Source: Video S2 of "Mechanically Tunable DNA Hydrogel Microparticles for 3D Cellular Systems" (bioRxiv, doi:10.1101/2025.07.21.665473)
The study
The authors build micron-sized gel beads from self-assembling DNA. Two kinds of multi-armed DNA nanostars, whose sticky ends do not match each other, are enclosed with a complementary DNA linker strand in water-in-oil droplets. The resulting particles are later released from the droplets into aqueous buffer, and their material properties are examined.

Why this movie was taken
It is part of the basic description of the released particles. It shows a fluorescence recovery after photobleaching (FRAP) experiment on one particle of the "3-arm short" nanostar design; there are no cells. A fraction of one DNA strand carries the dye Cy3 (yellow, excited at 561 nm), so yellow shows where labelled, unbleached DNA is. In FRAP, a laser bleaches the dye in a chosen area and the fluorescence is then followed over time. Single confocal channel, one panel. The printed clock runs from 0.0 to 99.5 s over 200 frames, about 0.5 s apart. Scale bar 10 µm.

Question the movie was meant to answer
How does the fluorescence in the bleached area behave over time, and what does this say about how mobile the DNA is within the particle?

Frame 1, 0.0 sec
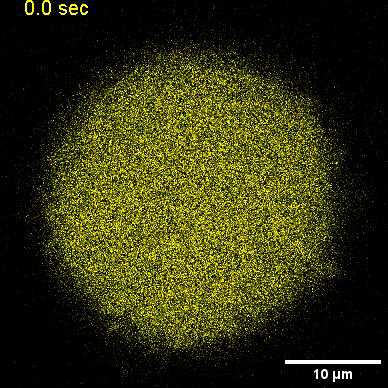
The particle is a gel held together only by base pairing. Three-armed DNA nanostars of two kinds cannot bind each other directly, because their sticky ends do not match. The linker strand bridges them, so each nanostar becomes a junction in a network. In the companion movie of formation, DNA first fills the droplet and then contracts over two hours into a rough-edged ball about half the droplet's width; this released particle probably formed the same way. Because some copies of one strand carry Cy3, the fluorescence maps the network's DNA.

What matters is how long the bonds last. If the linker duplexes open and re-form quickly, nanostars can swap partners and the particle flows like a viscous liquid, as many linker-free nanostar condensates do. If the bonds outlast the recording, the DNA is locked in place and the particle behaves as a solid gel. Bleaching Cy3 in one area marks that DNA without removing it, so any recovery must come from labelled DNA moving in.

At present the network appears intact and unbleached. Cy3 fills a rounded body about 29 µm across, with no dark core, shell or large separated domains; the fine grain is mostly photon noise. The signal fades gradually at the rim, which may reflect a looser DNA periphery or simply the optical section through a curved surface. Mobility cannot be judged yet.

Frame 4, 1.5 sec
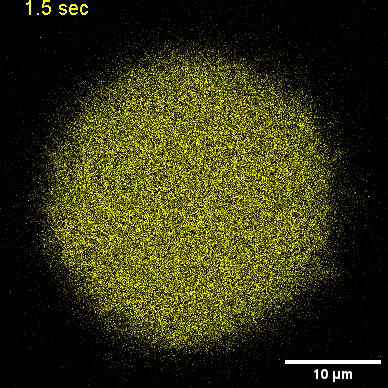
The DNA network shows no visible change over these 1.5 s. No area has been bleached yet, and Cy3 still fills the whole particle at about the same level, so this is the pre-bleach baseline. Four scans cause no obvious dimming, which suggests that the imaging light destroys little dye; a later dark area could then be put down to the bleaching pulse. The grain rearranges completely from one frame to the next, as photon noise would, and does not show DNA moving.

The particle also holds its place and outline, including a slight irregularity on its flank. A freely flowing droplet would tend to smooth this away through surface tension, but a very viscous one could keep it this long, so the persistence only hints at a solid. Even signal also hides exchange: nanostars could be swapping partners now without altering the fluorescence.

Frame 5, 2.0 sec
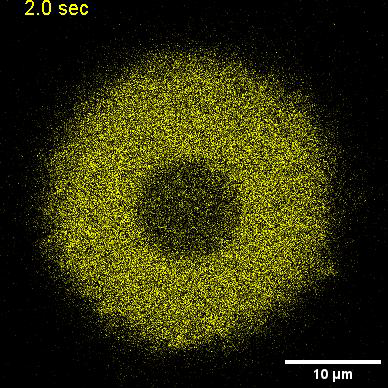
The laser has now destroyed the Cy3 on most labelled strands in a disc about 10 µm across near the particle's centre, leaving dark DNA there surrounded by a reservoir of fluorescent DNA. The network itself probably remains: the outline and flank irregularity are unchanged, and no brighter ring of displaced DNA surrounds the disc, as might appear if heating had melted the linkers and pushed material outward.

The disc still holds some signal. Surviving dye, light from DNA above or below the focal plane, or a small, fast pool that has already moved in could each explain it.

Its boundary is fairly distinct, with only a narrow soft edge. Free nanostars in water, at an expected few tens of µm²/s, would cross this disc in well under a second, so most labelled DNA is probably held back by the network. Slow partner exchange remains possible; the test is whether the disc fills inward from its edge.

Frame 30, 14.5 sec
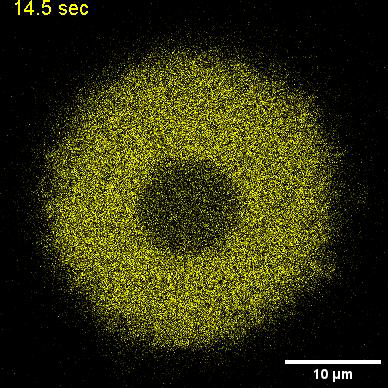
The network is holding its labelled DNA in place: 12.5 s after the bleach, the disc is still 10.4 µm wide and a little over 40% as bright as the DNA around it, with no bright front creeping in from its rim. The soft edge left by the pulse, about 0.6 µm, has not widened. Averaged over neighbouring scans, extra blurring of more than about 0.2 µm should show, so the labelled DNA diffuses at no more than about 0.002 µm²/s, roughly ten thousand times slower than expected for free nanostars.

Multivalency probably explains this. One linker duplex may open, but a nanostar tethered by its other arms stays put and tends to rebind; to travel, it must free all its arms at nearly the same time. Bond opening is therefore not excluded, only long-range movement.

The disc's residual signal shows no clear rise, so no slower mobile pool is evident. Any small, fast pool would have equilibrated before the first post-bleach scan. A very viscous liquid, recovering over an hour or more, remains possible.

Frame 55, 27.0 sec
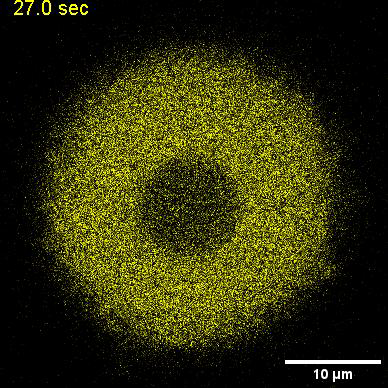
The DNA network did not visibly rearrange: 25 s after the bleach, the disc is as dark and wide as it was at 14.5 s, and its small frame-to-frame differences do not build into a trend. With twice the elapsed time and still less than about 0.2 µm of extra blurring at the edge, the limit on labelled-DNA diffusion halves, to about 0.0008 µm²/s. Even at that limit, nanostars would need about two hours to half-refill the disc, so a very viscous liquid is still not excluded.

The disc also acts as a mark written into the gel. The whole particle has drifted about 0.2 µm, and the disc has gone with it, staying round and fixed relative to the outline. The network is therefore not visibly shearing or circulating inside, as a droplet stirred by internal flow would. Loss of dye to scanning is not hiding a recovery, because the surrounding unbleached DNA has not dimmed. Linkers probably still tether most nanostars through several arms at once.

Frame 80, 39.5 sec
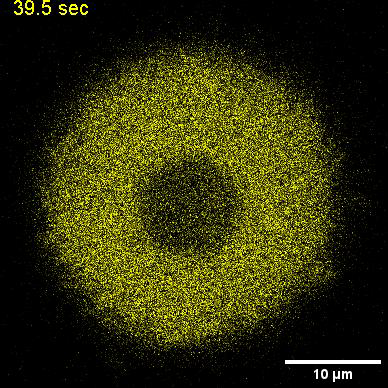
The network again keeps its labelled DNA in place while the particle begins to turn as a whole. At 37.5 s after the bleach, the bumps on its rim and the faint density texture of the network outside the disc have rotated together by about 1.5°, with their pattern intact. The disc is still 10.4 µm wide, equally dark and no softer at its edge, which lowers the limit on labelled-DNA diffusion to about 0.0005 µm²/s. At that limit, half-refilling the disc would take over three hours, so this remains a bound on mobility and does not prove permanent arrest.

The disc's interior also fails to brighten appreciably as a whole. Cy3 parked in a reversible dark state would return throughout the disc without any DNA moving, so the dye loss appears lasting on this timescale. Nor is there a clear gain from labelled DNA entering from above or below the focal plane. Single linker duplexes may still be opening and rebinding locally, but such exchange is not carrying nanostars over micrometres.

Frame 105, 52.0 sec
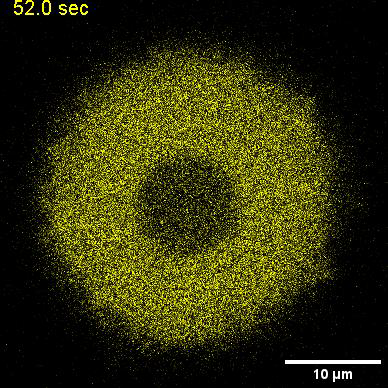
The DNA network again shows no redistribution of its labelled strands, though the particle continues to wander. Since the bleach it has drifted about 0.3 µm and turned about 2°, carrying the disc with it. At 50 s after the bleach, the disc remains 10.4 µm wide with an equally soft edge, and its interior only flickers between scans. With less than about 0.2 µm of extra blurring, the limit on labelled-DNA diffusion drops to about 0.0004 µm²/s, which would put half-refilling at roughly four hours. A very viscous liquid remains possible.

The result also bears on the Cy3 strand itself. If many labelled strands were coming off the network and diffusing freely, they should carry fluorescence into the disc and bleached strands out, yet no such mixing is visible. Most labelled strands therefore probably stay paired within network-bound DNA. A mesh close to nanostar size could also slow any freed nanostar, adding steric hindrance to rebinding; this movie cannot separate the two.

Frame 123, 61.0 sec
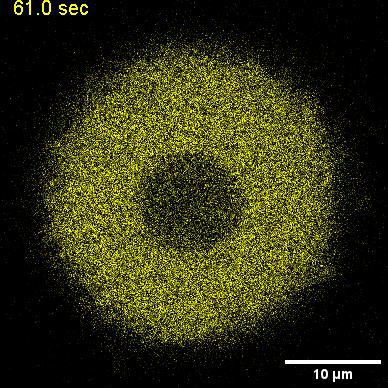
The DNA network did not rearrange over these 9 s, but the particle kept moving as one piece, its drift since the bleach reaching about 0.5 µm. At 59 s after the bleach, the disc keeps its width, its soft edge and its dim residual signal. If the edge has gained less than about 0.2 µm of blur, labelled DNA diffuses at less than about 0.0003 µm²/s, so half-refilling would take at least five hours or so.

The particle's outline gives a second clue. Its whole rim is uneven, and these micrometre-scale bumps have lasted a minute in the same pattern, turned by 2 to 3° as a set. Surface tension in nanostar liquids is very weak, about 4 µN/m [PMC10275875], so such bumps could survive this long only if the viscosity were above roughly 200 Pa·s. Linker-free three-armed motifs at their transition temperature are a thousandfold more fluid, near 0.1 to 0.2 Pa·s [PMC10044877]. Both the shape and the disc therefore fit a gel whose linkers hold nanostars over micrometres, but neither yet separates a solid from an extremely viscous liquid.

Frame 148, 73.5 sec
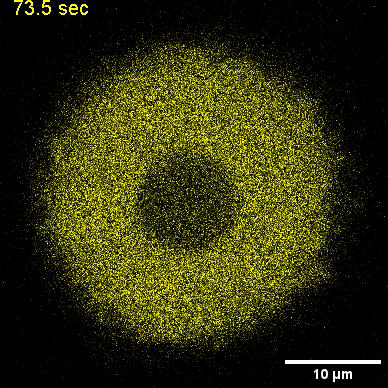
The DNA network still holds its labelled strands in place. At 71.5 s after the bleach, the disc remains 10.4 µm wide, its edge is no softer, and its dim interior only flickers between scans, although the particle has by now drifted more than 0.5 µm and turned about 3°. If the edge has gained less than about 0.2 µm of blur, labelled DNA diffuses at less than about 0.0003 µm²/s, so half-refilling would take around six hours or more.

That bound says less about single nanostars than about long-range transport. If a freed nanostar rebinds about one mesh spacing away, assumed here to be 20 nm, the limit still allows a few such hops per second. Bonds lasting far longer probably explain the arrest, but this movie shows only that local exchange, if present, does not add up to mixing across the disc's edge.

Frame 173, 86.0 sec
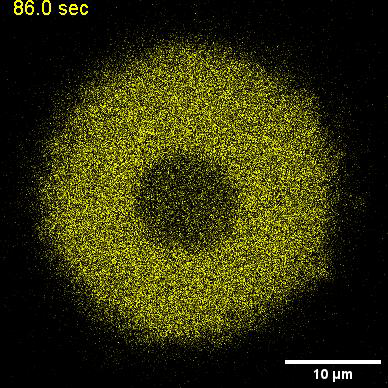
The DNA network has not mixed: at 84 s after the bleach, the disc is still 10.4 µm wide and about as dim as before, with no inward filling from its edge. With less than about 0.2 µm of extra blur, labelled DNA diffuses at less than about 0.00025 µm²/s, so half-refilling would take about seven hours or more.

The particle's outer boundary adds a separate point. No oil or surfactant now confines the DNA, and the visible cross-section has slowly widened, its radius growing by about 0.2 µm, or between 1 and 2%, since the bleach. Uniform swelling would stretch everything inside by the same fraction, yet the disc's radius and the spacing of the network's faint texture have changed by well under 1%. The particle is therefore more likely drifting slightly along the optical axis, so that a wider level comes into focus, than taking up water; a change confined to the rim is also possible. The Cy3 signal outside the disc does not fall, so the network is not shedding much labelled DNA into the buffer. A cohesive viscous liquid could also keep its DNA.

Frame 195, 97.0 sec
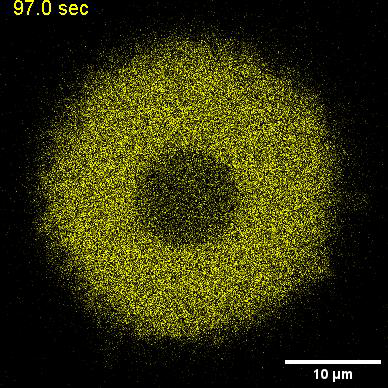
The DNA network is still not mixing its labelled strands. At 95 s after the bleach, the disc remains 10.4 µm wide and dim, and its edge is as narrow as just after the pulse. Any gain in its interior amounts to one or two percent of the lost signal, without an advancing front, and the shifting focal level could account for it. With less than about 0.2 µm of extra blur, labelled DNA diffuses at no more than about 0.0002 µm²/s, so half-refilling would take at least eight hours or so.

The particle has meanwhile drifted about 1.1 µm and turned about 4°. Inner and outer parts of the network have turned by nearly the same angle, and their faint texture still matches the first scans after the bleach, so the micrometre-scale architecture appears frozen. Linker duplexes joining each nanostar through several arms are the likely cause, although the movie does not measure bond lifetimes. Nanostar droplets with weaker bonds, near their phase-separation temperature, refilled a similar disc about halfway within 200 s, while those with long, stable sticky ends hardly did [PMC12928539]. A much longer recording at this temperature would be needed to tell very slow flow from a permanently arrested network.

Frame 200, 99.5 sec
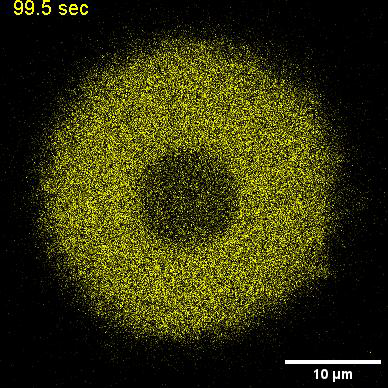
The DNA network did not visibly change over these last 2.5 s. At 97.5 s after the bleach, the disc is still 10.4 µm wide and dim, with small differences between scans, so the recording ends without meaningful recovery and the diffusion limit stays near 0.0002 µm²/s.

One alternative remains. Intense bleaching can generate reactive oxygen that damages or cross-links biomolecules, so the pulse might have stiffened the disc and slowed labelled DNA from entering. The network outside the disc makes this less likely as the whole explanation: its rim bumps and faint internal texture, which the pulse did not touch, have also kept their pattern while the particle turned. Pattern alone cannot show whether individual nanostars swap within it, but it shows that the unbleached gel is not flowing either. Linker-joined, multivalent nanostars probably account for most of the arrest.

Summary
The particle is a DNA gel in which linker strands bridge two kinds of three-armed nanostars by base pairing. Cy3 on some strands reports where labelled DNA sits. From 0.0 to 1.5 s, labelled DNA fills the roughly 29 µm particle fairly evenly. By 2.0 s, the laser has bleached a disc 10.4 µm wide near its centre, leaving a little over 40% of the signal. The disc keeps its width, soft edge and dimness at 14.5, 52.0, 73.5 and 99.5 s, so surrounding labelled DNA is not mixing in. Multivalent attachment probably explains this, because a nanostar must free all its arms before it can travel.

Meanwhile the particle moves as one body. After the bleach it drifts about 1.1 µm and turns about 4°, carrying the disc, its rim bumps and its faint internal texture along in an unchanged pattern. Its visible cross-section widens by about 2% in radius, but the disc and the texture do not stretch with it, so a slight shift in focal level is more likely than swelling. An extremely viscous liquid could also turn as one body over 100 s.

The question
Fluorescence in the bleached disc shows no meaningful recovery during the 97.5 s after the bleach: any rise is one to two percent of the lost signal, without a front entering from the edge. Compare 0.0 s, before bleaching, with 14.5, 52.0, 73.5 and 99.5 s. Most labelled DNA therefore does not move over micrometres in this time. The disc's edge stays about 0.64 µm wide; extra blurring above about 0.2 µm should have shown, so the diffusion coefficient is at most roughly 0.0002 µm²/s. In other work, nanostar droplets with weaker bonds refilled a similar disc about halfway within 200 s near their phase-separation temperature, while those with long, stable sticky ends recovered little [PMC12928539].

The movie answers only partly how mobile the DNA is. It cannot exclude a small pool that moved before 2.0 s, local bond exchange, or flow over hours. It also shows only one particle.

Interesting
First, the particle turns while its interior keeps the bleached mark. Inner and outer parts of the network rotate by nearly the same angle, so the gel behaves as a connected body. I am confident of the turn, which stage drift cannot produce. Its size, and that of the drift, are about what thermal motion alone would give a bead this large in water, though gentle flow could contribute. Tracking many particles would separate the two, and pulling on a particle carrying a bleached grid would test its elasticity.

Second, the uneven rim persists throughout. It may be a shape set during gelation that the network cannot relax; in the companion formation movie, the contracting DNA already has a rough edge inside its droplet. I am confident it persists, less sure of its origin. Following one particle from droplet to release, then for hours, would test this.

Third, faint signal extends beyond the main rim, including two small spurs that turn with the particle. The spurs are therefore probably attached DNA, and such a fringe might affect how cells or proteins contact the particle. I am fairly confident about the spurs, but the diffuse halo around the rest could be out-of-focus light from a curved surface. A z-stack and size-graded fluorescent probes would distinguish them.

